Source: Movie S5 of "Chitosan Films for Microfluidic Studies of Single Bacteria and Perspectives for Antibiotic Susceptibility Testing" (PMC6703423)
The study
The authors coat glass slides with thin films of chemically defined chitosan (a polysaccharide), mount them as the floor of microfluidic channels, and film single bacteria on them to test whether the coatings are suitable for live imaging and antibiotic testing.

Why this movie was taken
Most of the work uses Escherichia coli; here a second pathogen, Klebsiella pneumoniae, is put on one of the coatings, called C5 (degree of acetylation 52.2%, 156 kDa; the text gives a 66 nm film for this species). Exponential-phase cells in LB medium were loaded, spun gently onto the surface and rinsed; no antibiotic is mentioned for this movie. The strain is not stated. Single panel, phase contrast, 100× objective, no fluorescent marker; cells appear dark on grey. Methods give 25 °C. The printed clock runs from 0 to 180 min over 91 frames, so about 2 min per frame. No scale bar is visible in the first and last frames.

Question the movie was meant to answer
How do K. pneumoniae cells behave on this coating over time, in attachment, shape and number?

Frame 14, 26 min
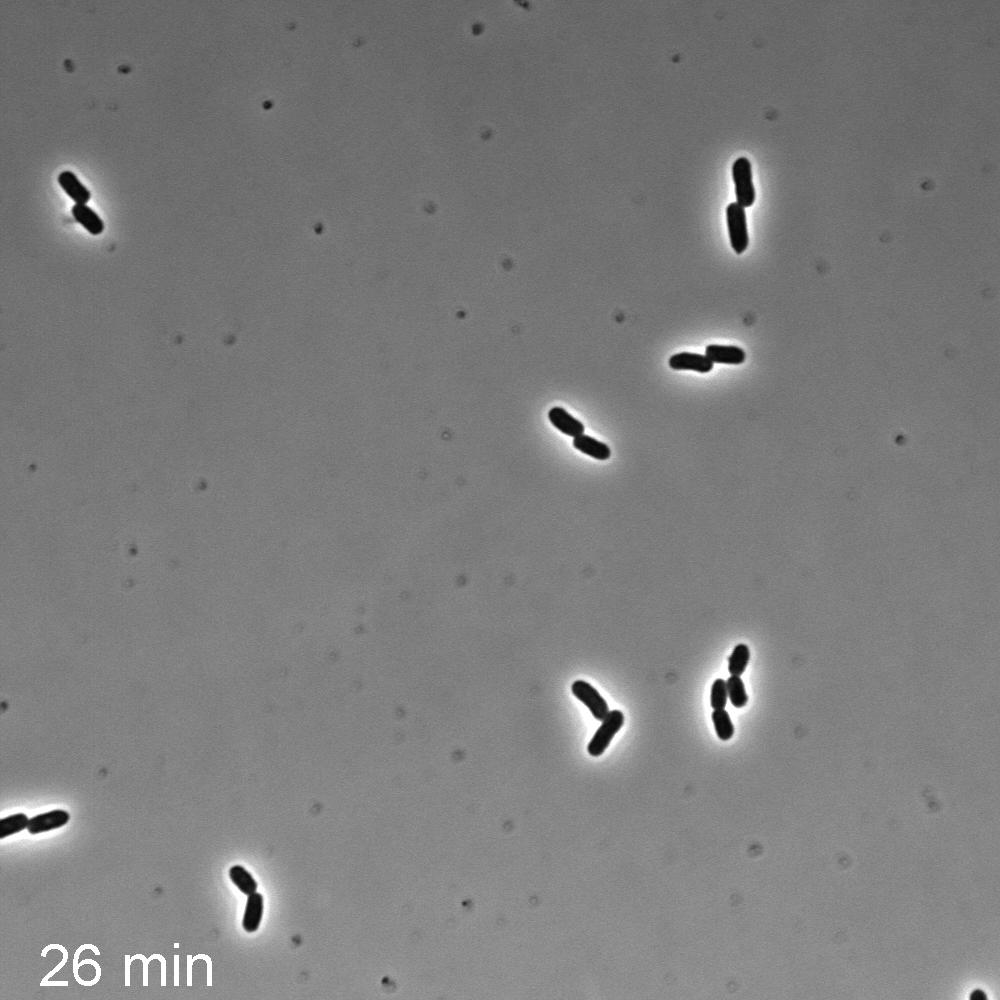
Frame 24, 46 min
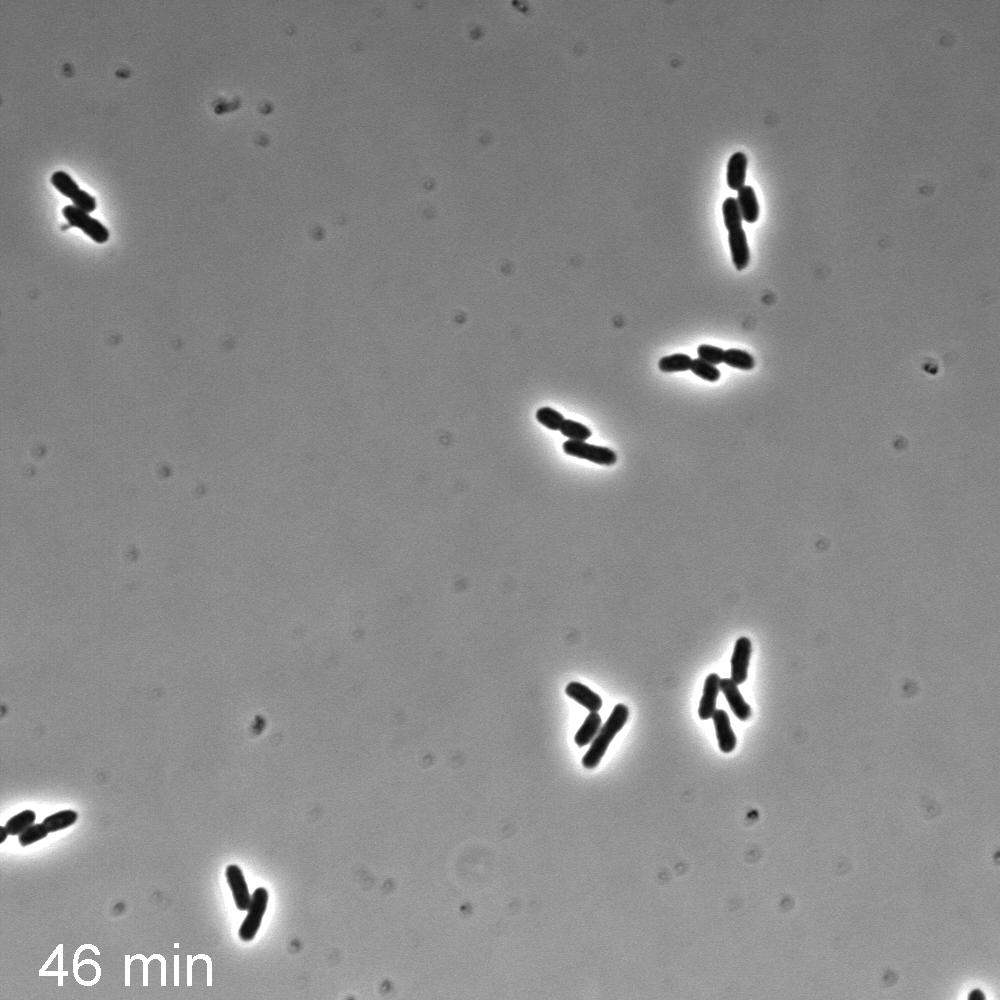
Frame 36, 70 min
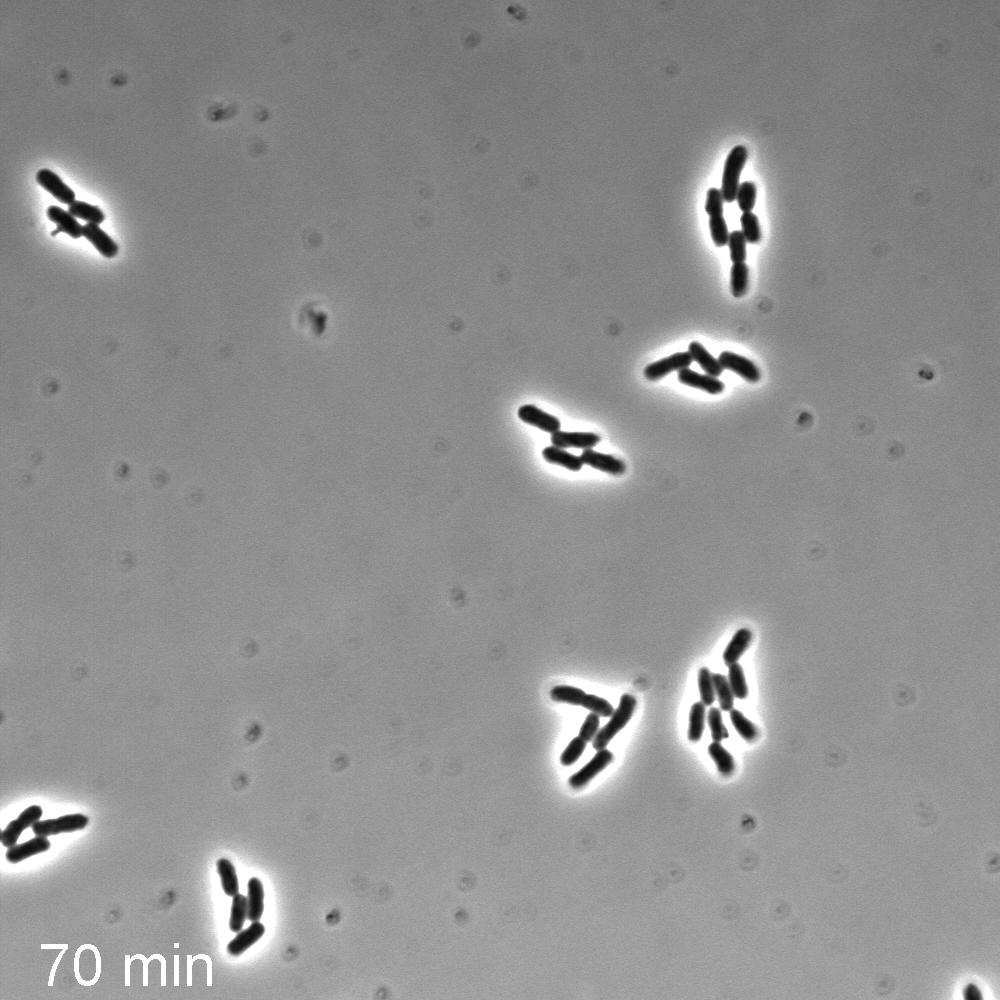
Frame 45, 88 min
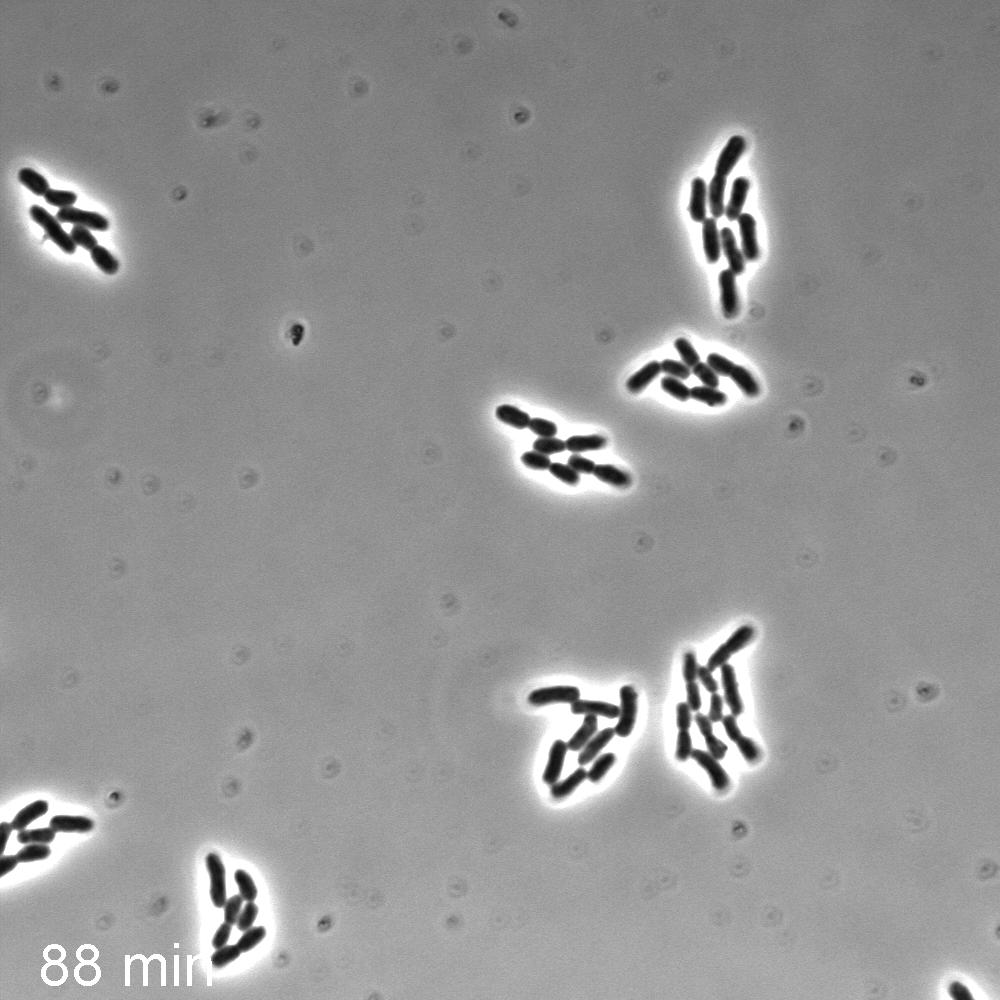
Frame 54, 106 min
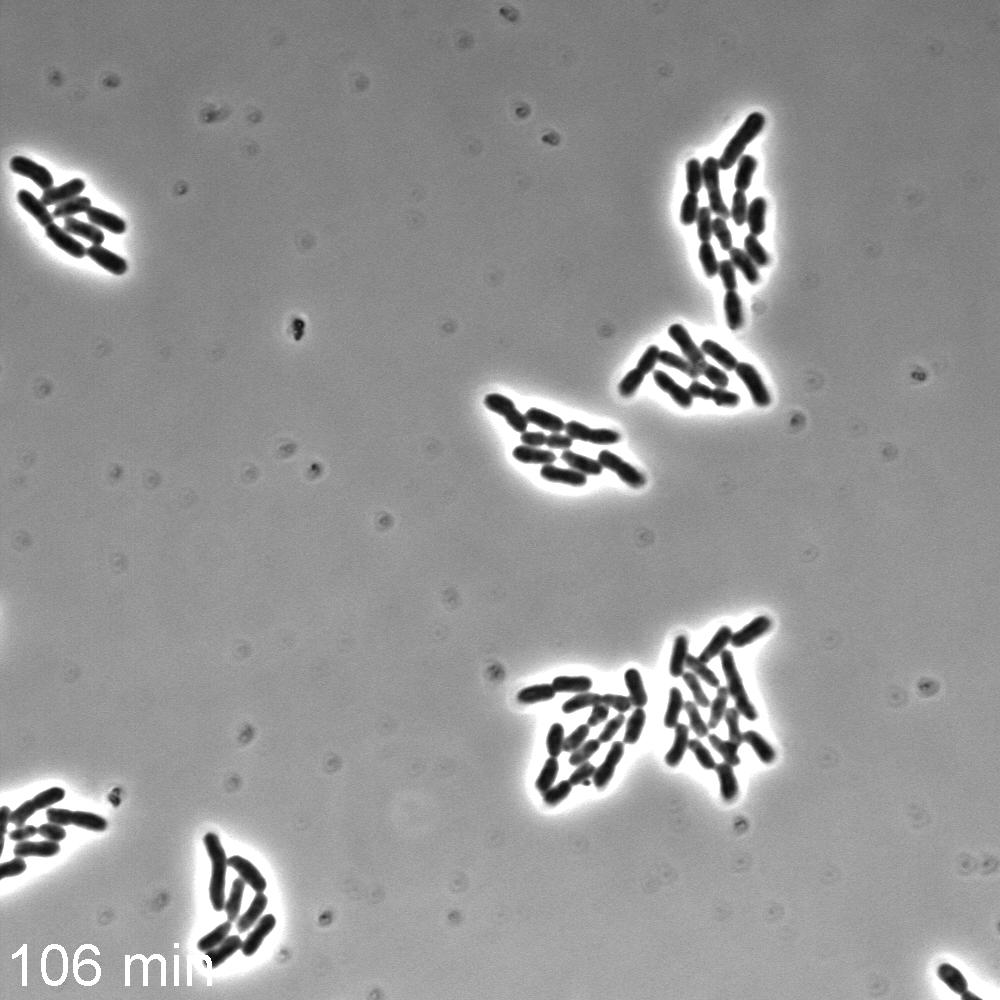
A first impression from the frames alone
Settling is almost absent for two hours, then accelerates faster than the cells grow. Seen: one rod lands by 4 min and no lasting arrival is evident on the sheets until about 136 min. The notes then record about five over the next 20 min, about five in the following 12 min and about ten cells or pairs in the last 12 min. Inference: a planktonic population doubling every 33-40 min would give a smoother rise, so this looks like a threshold release, starting soon after inner cells begin to tilt (about 112-124 min). It could be a dispersal step caused by crowding rather than a starvation programme, since lone cells keep growing. Small counts, flow changes or clumps could also explain it.

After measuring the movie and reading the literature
Late wave of cells landing beside crowded colonies
In this one movie a single bacterium landed on the film at 4 minutes, none from then until 134 minutes, and 22 cells or pairs from 136 to 180 minutes, mostly close to crowded colonies that were beginning to leave the flat layer.

What could not be tested comes first: no bacterium was followed from a colony to its landing place, depth was not imaged, flow was not recorded, and there is one Klebsiella movie. Cause and origin are therefore inferred.

The timing is real. One rod lands at 4 min, none from then until 134 min, and 22 cells or pairs from 136 to 180 min, 13 of them in the last 12 min (crops). Three are ambiguous. A liquid population doubling every 35 min predicts about nine early landings. The late rate doubles in about 10 min (6-20), against about 36 min for colony growth.

The landings are also placed unevenly. Their median distance to a colony is 52 px, half that expected by chance, and the 21 on the right side are all within 98 px, two to three cell lengths. Out-of-focus objects in the liquid increase three- to sixfold in the same period. In about five of 22 cases a blurred cell hovers at the site one frame before. The flat growth of an unmerged colony slows to about 53 min per doubling, as if new cells were leaving the plane.

I read this as crowding: cells squeezed out of the attached layer come loose and some re-attach (about 70%). That most came from the colonies beside them is about even odds. Against a purely local source, colonies on the left hold about a quarter of the footprint but have one landing of 22, and at four sites nothing was visible one frame earlier. Cells shed elsewhere and caught near colonies, or a change in flow near 146-150 min, remain possible.

The first reader's threshold did not hold up. Colonies had their first neighbouring landing at anything from about 14,000 to 25,000 px, and one reached 21,000 px with none. Nor was there one common time. The reader's refuter, liquid cells rising with landings, was met but cannot decide, because shed cells fill the liquid too.

E. coli on the same coating (Movie S6) has its first clear landing at 170 min, after bright patches form; position was not tested there.

The paper describes escape from the monolayer for E. coli, but its Klebsiella count stops at 120 min, before the late wave. The chain from second layer to detachment, reattachment and faster surface gain is already published for E. coli under slow flow (PMC11263347). What is left is one early Klebsiella example, with a caution that in this movie surface counts after about 130 min include arrivals.

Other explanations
1. Cells shed elsewhere, inside or outside the field, carried by flow and trapped near colonies (about 20-25%; same shedding, not local). For: work flow of 3 ml/h in Methods, far-defocused objects, 1 of 22 on the left, four sites with no precursor. Against: about 5 of 22 with a cell hovering at the site one frame before.
2. General planktonic growth (about 5%). Against: about 9 early landings predicted, 1 seen; random positions predicted; channel rinsed. At an implausible 20 min doubling the rejection is only p=0.04.
3. Flow or handling change near 146-150 min (about 10%, may add to others). For: transients jump at frames 73-75. Against: first landing at 136 min. No flow record for this movie.
4. Regulated or starvation dispersal (under 5%). Against: footprints still grow. No direct test.
5. Chance (under 2%) under the independence assumption; pairs and bursts weaken this.
The proposed refuter, liquid density rising with landings, was met. It does not separate shedding from planktonic growth, since shed cells also fill the liquid. The other refuter, same onset time at every colony, was not met, but neither was a common onset size.

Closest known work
Nearest: PMC11263347 (opened). E. coli under slow flow: second layers formed upstream, which favoured detachment and downstream reattachment after about 280 min and accelerated growth of the attached population. Same chain and same late acceleration. Left as new: one Klebsiella movie, on chitosan, at 136-180 min, with landings close to colonies.
PMC5856753 (opened): adhesion sets colony size at second-layer onset in E. coli, under agarose; no release to liquid.
PMC4208374 (opened): footprint growth slows when E. coli leave the plane, for mechanical reasons, under agarose.
PMC6760147 (opened): K. pneumoniae released from 16 h biofilms recolonise surfaces; bulk and much later.
PMC3856045 (abstract only): single-cell detachment is intrinsic to biofilms.

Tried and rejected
Detector count alone (debris, rims, bright centres). First footprint measure, which broke after 120 min and gave a false 193 min doubling; replacements still jump at merging. Inner brightness as onset of tilting: no clean onset. Pre-landing signal at each site: contaminated by neighbouring colony movement at most sites, absent at four. Size threshold: first landings scatter from about 14,000 to 25,000 px. Nearest colony as source: neighbour assignment only. Literature searches: checks.

